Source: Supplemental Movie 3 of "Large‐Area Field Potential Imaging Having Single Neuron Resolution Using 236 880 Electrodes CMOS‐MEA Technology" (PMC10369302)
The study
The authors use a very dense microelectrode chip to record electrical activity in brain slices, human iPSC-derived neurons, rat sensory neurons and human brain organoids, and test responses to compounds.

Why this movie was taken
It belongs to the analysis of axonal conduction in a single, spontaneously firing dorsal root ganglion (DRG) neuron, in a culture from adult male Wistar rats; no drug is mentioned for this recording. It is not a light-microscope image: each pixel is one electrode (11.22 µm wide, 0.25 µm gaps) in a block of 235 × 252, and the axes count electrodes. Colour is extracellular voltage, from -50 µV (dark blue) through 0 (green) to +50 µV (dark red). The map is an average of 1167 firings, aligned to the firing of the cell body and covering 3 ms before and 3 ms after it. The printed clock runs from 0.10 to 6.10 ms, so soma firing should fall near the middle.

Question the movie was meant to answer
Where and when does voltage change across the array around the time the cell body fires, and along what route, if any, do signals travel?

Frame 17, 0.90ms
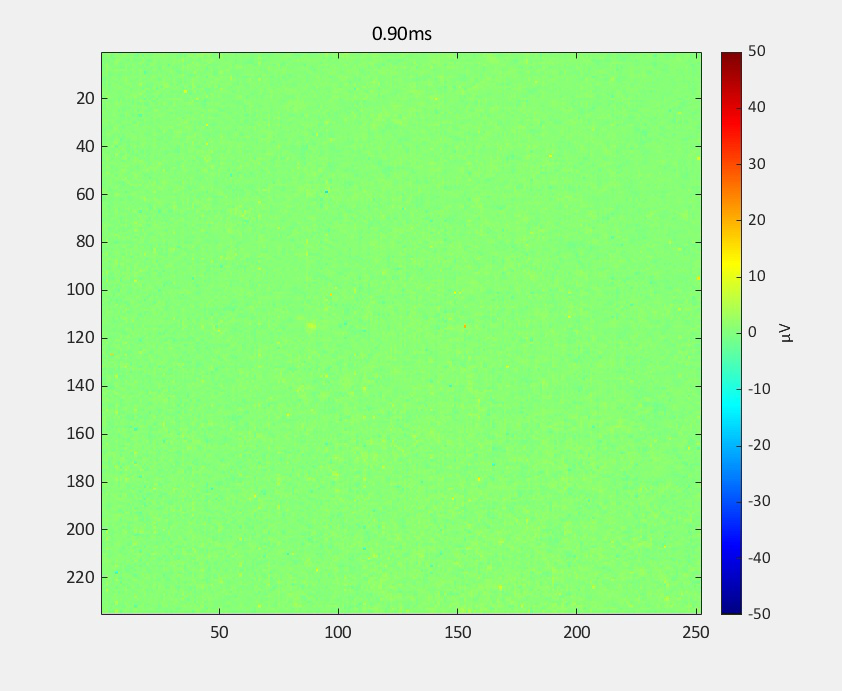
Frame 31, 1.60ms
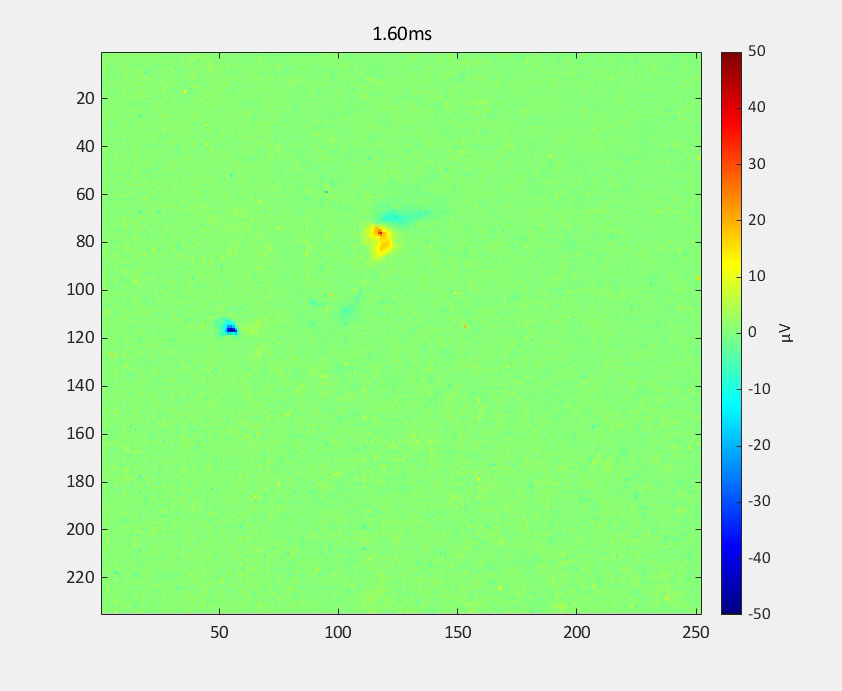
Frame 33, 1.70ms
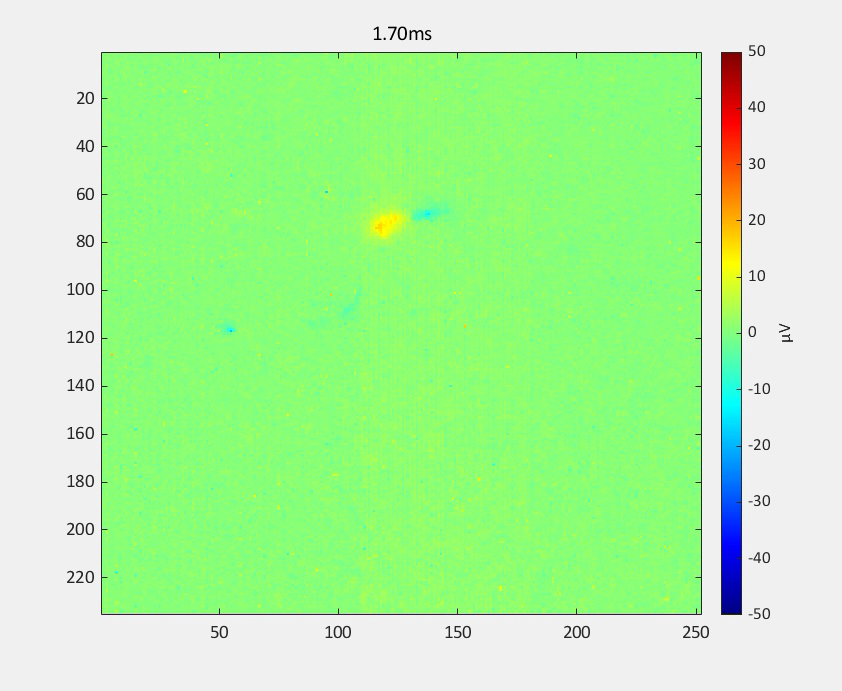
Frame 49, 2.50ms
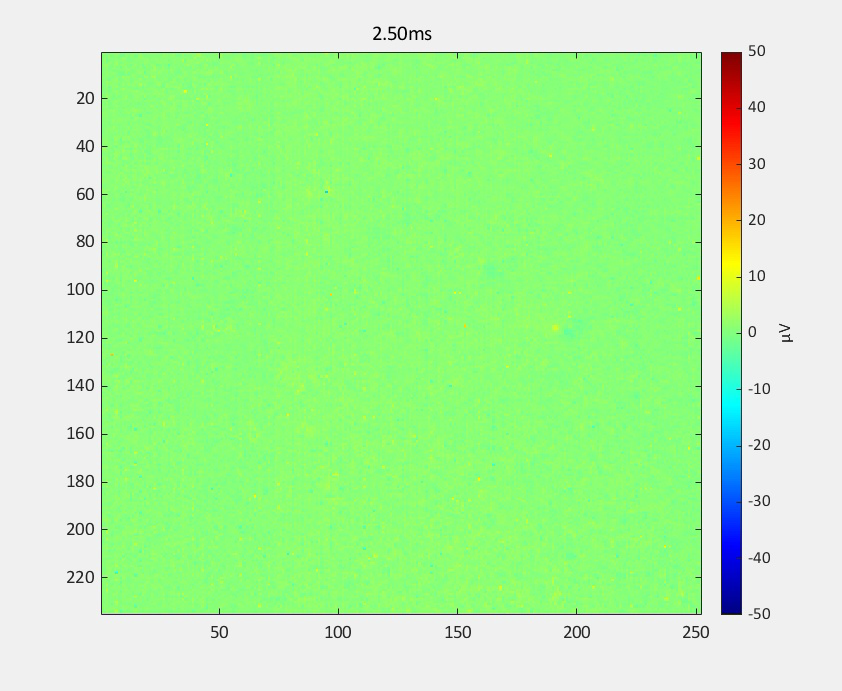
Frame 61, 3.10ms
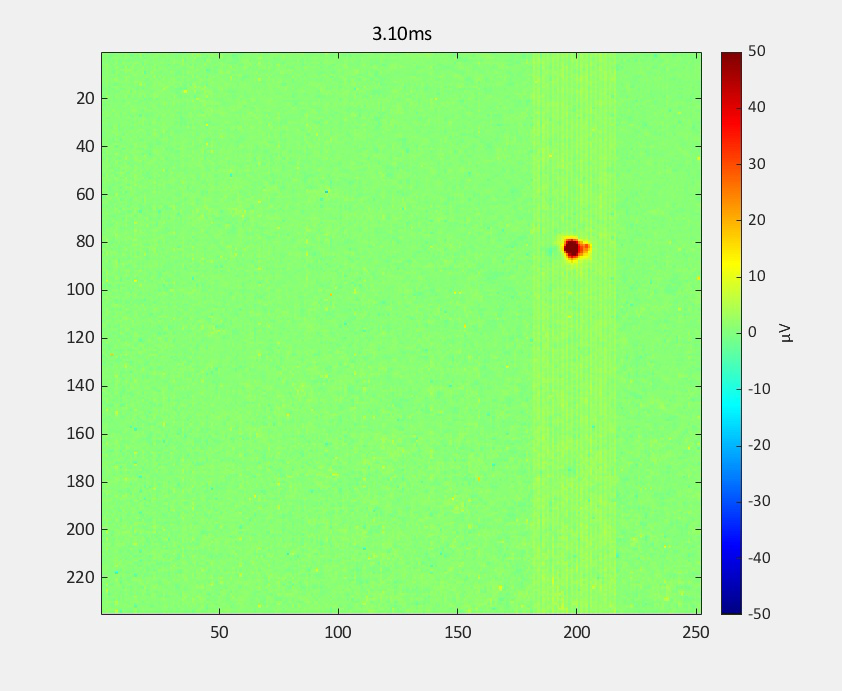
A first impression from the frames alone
One axon carries a spike toward the soma and then away from it, nearly mirror-symmetric in time around somatic firing. Seen: firing starts beside the distal fork, runs to the soma (peak 3.10 ms), then the same places fire in reverse order. The starting site peaks about 1.9 ms before and 1.9 ms after the soma, at about 1.25 m/s inward and 1.15 m/s outward. Inference: the average probably mixes distally started and soma-side started firings. Same-trial reflection is less likely. The site nearest the soma fires only 0.7 ms apart on the two passes, and a spike returning into relatively refractory membrane should be slower and weaker. Here the return is generally stronger and almost as fast. If true, one sensory neuron switches its direction of conduction between firings.

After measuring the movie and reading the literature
One sensory axon carries spikes both ways
In the average of 1,167 firings of one cultured rat sensory neuron, a spike runs from a far point on the axon to the cell body and another retraces the path outward; signal sizes suggest, but cannot prove, two separate kinds of firing mixed together and not one spike that turns around.

A sensory neuron can start a spike at the far end of its axon, and under some conditions closer to the cell body. This movie, an average of 1167 firings of one rat DRG neuron, shows travel in both directions.

The deciding test could not be run: the movie contains no single firings, so whether one firing carries one pass or both is inferred.

The observation itself holds. An inward wave starts at electrode (88,114), peaks about 1.9 ms before the soma and follows both bends to the soma at 3.1-3.2 ms. An outward wave then passes the sites in reverse. At 11 of 11 axon sites the two peak times add up to 6.11-6.23 ms; speeds are near 1.21 and 1.12 m/s. The tracks coincide to the nearest electrode. The first site shows no preceding opposite phase on the inward pass but a clear one on the outward pass, so the inward spike seems to begin there.

Does a spike bounce back, or are two kinds of firing averaged? Two axon ends beyond the starting site appear to conduct the same way in both passes, so their signal area roughly counts firings. Inward/outward area ratios are 0.71 and 0.67 (combined 0.70, 0.64-0.75; 40 of 44 pixels above the midpoint), and a waveform fit gives 0.64 and 0.68. With the paper's 486 inward firings of 1167, exclusive modes predict 0.71 and an outward spike in every firing predicts 0.42. Synthetic jitter lowers the ratio and never raises it. The passes are also only 0.71 ms apart near the soma, and the second is stronger in 92% of 503 axon pixels. A C-fibre model allows reflection but finds that it usually fails. I favour mostly a mixture, about 75%.

Some measurements disagree. Over the whole axon the ratio is 0.46 (positive) or 0.56 (negative), and it varies from 0.15 to 0.69 by segment. There the two passes run in opposite directions, so I do not treat these as counts. Returns after some inward firings remain possible, and undercounted inward firings would weaken the test.

The main finding is in the source paper, which reports the route, speeds, distal origin and 41.6% count and plots them in Figure 9. Figures 7 and 10 and the supplement add nothing on direction within a firing. What is left is an indirect hint, from one neuron, that most firings use one direction. Its cause and any switching order are untested.

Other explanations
1. One spike reflected in most or all inward firings: about 15%. For: a C-fibre model produces a soma-reflected spike that sometimes travels back outward (PMC4686302); whole-axon positive ratio 0.46. Against: in that model it normally fails (impedance mismatch, refractoriness); terminal ratio near 0.7; larger, nearly as fast return after 0.71 ms.

2. Partial mixture, a minority of inward firings also returning: not excluded, and counted inside the main explanation. If 486 is right, ratios of 0.64 and 0.61 would mean about 78 and 116 of 486 inward firings with a full-size return (16% and 24%; my arithmetic).

3. Two branches of the same neuron in one bundle, one carrying the spike in and the other out: about 5%. For: DRG neurons have a bifurcating axon. Against: tracks coincide at zero electrode shift; but branches closer than one electrode (11 µm) cannot be separated, and the terminal ratio argues against it only if the count of 486 is right.

4. A contact from another cell at (88,114) triggers the inward spike: about 5%, untested; it concerns the trigger and could coexist with a mixture. DRG cultures can form aberrant synapses (PMC7928449, abstract only).

5. Display, sorting or averaging artefact: under 3%. Signals are tens of SD above background, move continuously, and Fig. 9B-D plots them from the data.

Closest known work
NEAREST, opened: the source paper PMC10369302. Same recording, route, both speeds, distal origin and the 41.6% count. Left as new: only an indirect estimate that most firings carry one pass.
PMC4686302 (opened, passages): C-fibre model in which a spike reflected from the soma usually fails; bears on the reflection rival, no recording of this kind.
PMC9166549 (commentary; opened, passages): DRG neurons start spikes at peripheral terminals; an axon initial segment contributes spontaneous activity after nerve injury. No single-axon map.
PMC7845021 (opened, passages): spontaneous spikes in both directions in trigeminal nerve, whole-nerve recordings from cut ends.
PMC9058065 (opened, keyword search only, no direction terms found): rat sensory axons on a dense array.
PMC8621475 (opened, keyword search only, no match): DRG axons in microfluidics.
Abstract openings only: PMC6819512 (lobster motor axon, proximal and distal spike initiation suppress each other), PMC10685889 and PMC11069434 (ectopic spikes in cortical neurons).
Ref 41 of the paper (bidirectional conduction in DRG explants) was not found by my searches and not opened; it may be closer.

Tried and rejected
First colour conversion: false values of about -13.6 µV near zero; replaced. Peak ratio as a count of firings: 0.15 to 0.95 (10th-90th percentile) along the axon, dependent on direction and 0.1 ms sampling. Whole-axon area ratios 0.46 and 0.56, by segment 0.15-0.69: they go against or blur the mixture reading and are reported, but not used as counts because direction differs between passes. Terminal cut-offs: lowest value 0.59 (6 pixels). Perpendicular offset of the two tracks: 0.02 to 1 electrode, inconclusive. Soma amplitude: clipped. Synthetic jitter check: area is not fully jitter-proof; 0.2 ms of jitter turns a true 0.71 into 0.55 and 0.42 into 0.32. Movie 5: cannot decide.

